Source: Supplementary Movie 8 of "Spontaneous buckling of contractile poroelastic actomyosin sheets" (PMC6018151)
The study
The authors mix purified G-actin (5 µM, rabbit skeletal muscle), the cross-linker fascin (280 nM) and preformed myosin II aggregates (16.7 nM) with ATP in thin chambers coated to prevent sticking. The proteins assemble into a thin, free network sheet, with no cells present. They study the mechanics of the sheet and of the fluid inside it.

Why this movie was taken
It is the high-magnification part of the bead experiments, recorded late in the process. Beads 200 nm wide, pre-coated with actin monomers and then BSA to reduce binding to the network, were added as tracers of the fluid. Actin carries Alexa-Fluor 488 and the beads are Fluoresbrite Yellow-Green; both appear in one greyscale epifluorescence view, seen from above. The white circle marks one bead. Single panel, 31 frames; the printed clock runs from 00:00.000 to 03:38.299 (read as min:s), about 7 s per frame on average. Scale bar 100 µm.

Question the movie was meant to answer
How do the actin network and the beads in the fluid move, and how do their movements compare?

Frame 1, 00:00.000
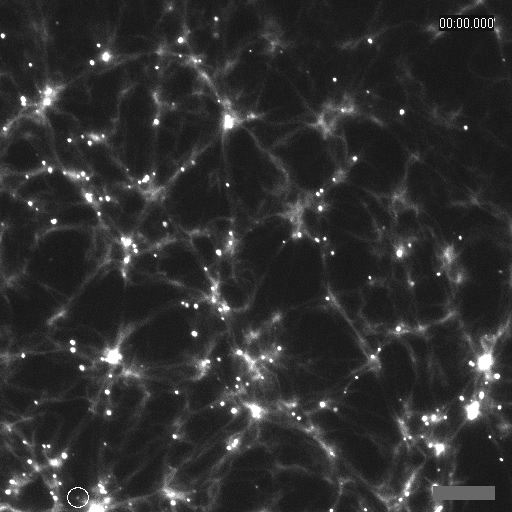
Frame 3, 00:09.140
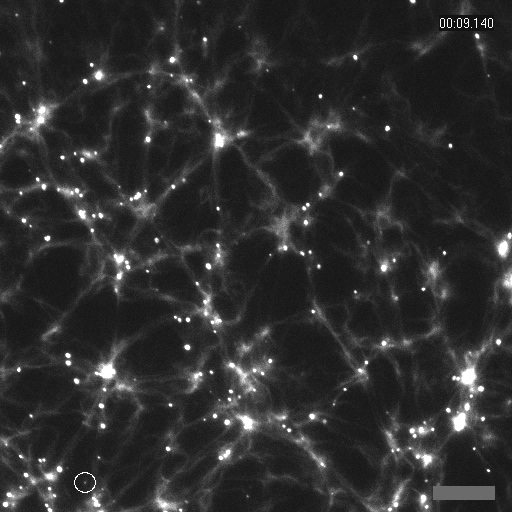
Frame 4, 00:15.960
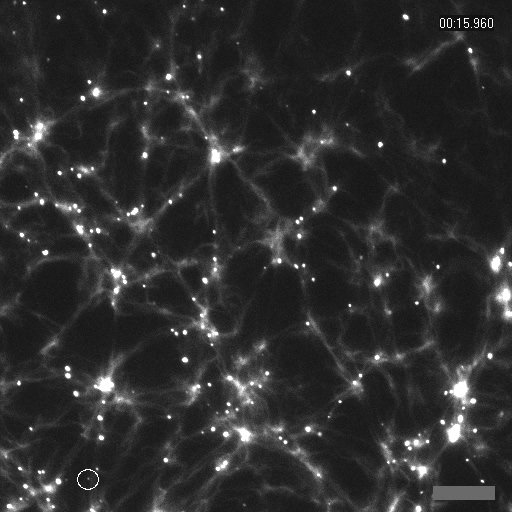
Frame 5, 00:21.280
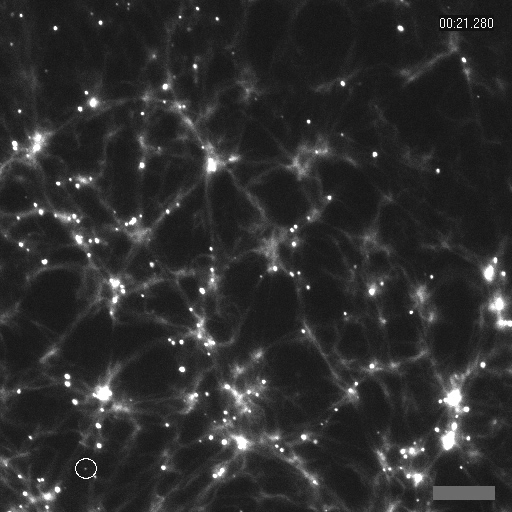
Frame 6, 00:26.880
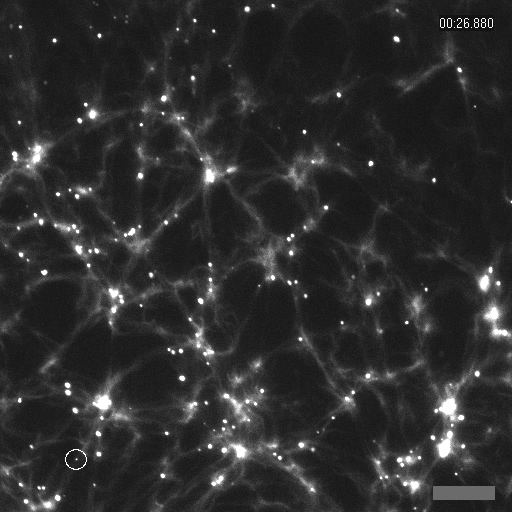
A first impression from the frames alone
Free beads move outward faster than the actin moves inward, which volume displaced by the shrinking mesh alone does not explain. Seen: up to about 02:00 the circled bead travels outward at roughly 2-10 µm/s in the laboratory frame while neighbouring actin moves inward at about 2-3 µm/s. Established: 5 µM actin is a dilute protein solution, so even a concentrated sheet should be mostly water; if the sheet filled the chamber, conservation of volume would leave water almost stationary in the laboratory frame as the mesh slid through it. Inference: a fast outward stream needs another source. Options are a return flow for fluid that the sheet drags inward at another height, fluid squeezed sideways as the sheet also loses thickness between confining surfaces, or a slow bulk flow through the chamber unrelated to contraction (leak, evaporation). The notes exclude stage drift but not bulk chamber flow, and this view shows only one side of the sheet.

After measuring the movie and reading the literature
Few beads outrun gel; displaced volume insufficient
As a contractile protein sheet shrinks, one tracked bead (and a minority in a second sheet) streams outward faster than the sheet moves inward, which is more than the volume of the shrinking solid could displace; where the returning water runs has not been measured.

What could not be tested comes first. No movie gives bead height, flux above and below the sheet, or a myosin-off control, so the cause of the outward stream is inference.

A sheet of actin, fascin and myosin shrinks while beads report the water. The first reader noticed beads outrunning the mesh and argued that a dilute gel cannot displace that much water.

The circled bead does this. It moves outward in 24 of 24 steps to frame 25, averaging 4.9 µm/s, while the mesh moves inward at 2.0-3.3 µm/s; it is faster than the gel in 18 of 24 steps. Opposite motion in one frame rules out drift. The wider claim about 'other free beads' fails on speed: two more beads travel outward, at 2.2-2.7 µm/s, about the gel's own speed. So 1 of 3 beads is faster. Automated search found no excess of outward tracks over its null, 8 against 10.

The paper reports and plots the outward motion. What the passages read leave open is the fluid budget. Its own conservation law needs a gel 71% solid for a ratio of 2.5, 64% for my 1.8, and 95% for 20. Five micromolar actin is about 0.015% by volume; generous compaction gives about 5%. The model reaches about 1.65. The first reader's objection to simple displacement holds, as inference.

Movie 7 adds a caution. Of 101 slowly linked tracks inside that sheet, 95 move inward; the projection agrees. My linker misses fast beads, and many inward beads may be caught in the mesh, so this is neither a census nor a water velocity. At least one bead is truly fast, reaching about 60 µm/s. 

Which way the water leaves is less clear than I would like. The paper's nine paths go several ways, and far beads are nearly still, but 9 of my 10 outward drifters are on one side, and still beads may be stuck to glass. One-way flow is therefore unlikely (0.1), not excluded. Thickness loss during lateral contraction was small where measured, in another gel.

I favour uneven return flow through low-resistance paths (0.65). A contracting-network model in droplets, PMC7173961, already has such recirculation. What is left as new is the volume mismatch and the inward majority. Localized jets remain possible (0.25); an origin in the central void was not tested. Confocal velocity profiles on both sides of one sheet would decide.

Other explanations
1. Plain poroelastic displacement as modelled in the paper (0.05): for, direction; against, needs phi above 0.5 and the model's ratio tops out near 1.65 (Supplementary Fig. 18e), below the reported 2.5 ± 0.7 and up to 20. My own mean ratio of 1.8 is close to 1.65, so the misfit in Movie 8 rests on phi rather than on the ratio.
2. Continuing loss of thickness (0.1): for, e falls from about 100 to 57 µm before lateral contraction; against, only 57 to 52 µm during it. Not measured in either bead gel.
3. One-way chamber flow (0.1): for, 9 of 10 of my drifters exit on the lower side in Movie 7, and Movie 8 shows one side only; against, Fig. 3b paths go several ways, far beads are nearly still, expelled beads slow. The stillness test is weakened if far beads are stuck.
4. Evaporation to the rim (0.05): against, sealed chamber, drop edge stays put, far beads still.
5. Stage drift or display artefact (<0.02): opposite motions in one frame.
6. Mislinked beads: a real risk in every automated count here; not for the circled bead or the two beads followed by eye.

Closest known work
PMC6018151 (source, opened): same comparison, same numbers; explains it by displacement. PMC7173961 (opened, passages): model of a contracting actomyosin network in a droplet in which cytosol is pulled along with the network and returns near the boundaries where network density and resistance are low. Same mechanism as favoured here; differs in being a turnover steady state, with modelled flow, in a droplet. PMC4764591 (seen in search, not opened): contracting microtubule networks. Left as new: the mismatch between the measured speeds and the solid volume needed, and the count of mostly inward beads in Movie 7. Five searches of titles and abstracts are a limited look.

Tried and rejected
Origin of fast beads at the central void: not tested against a null. One fast chain begins near the void at about (122,228), but the brightest fast bead begins well below it at about (117,279), so I drop the claim. Outward peak in Movie 8 histogram: absent. Outward-track search in Movie 8: first version caught the drawn circle, masked version 8 against 10 in null. Strict fast search in Movie 7: 3 outward, 7 inward, and blind to visible fast beads. Late-frame track list in Movie 8: mostly mislinks. Gel-radius fit in Movie 7 reads about 5% below Fig. 3c. My two first gel-radius and tracking script in Movie 7 failed once and was rerun.

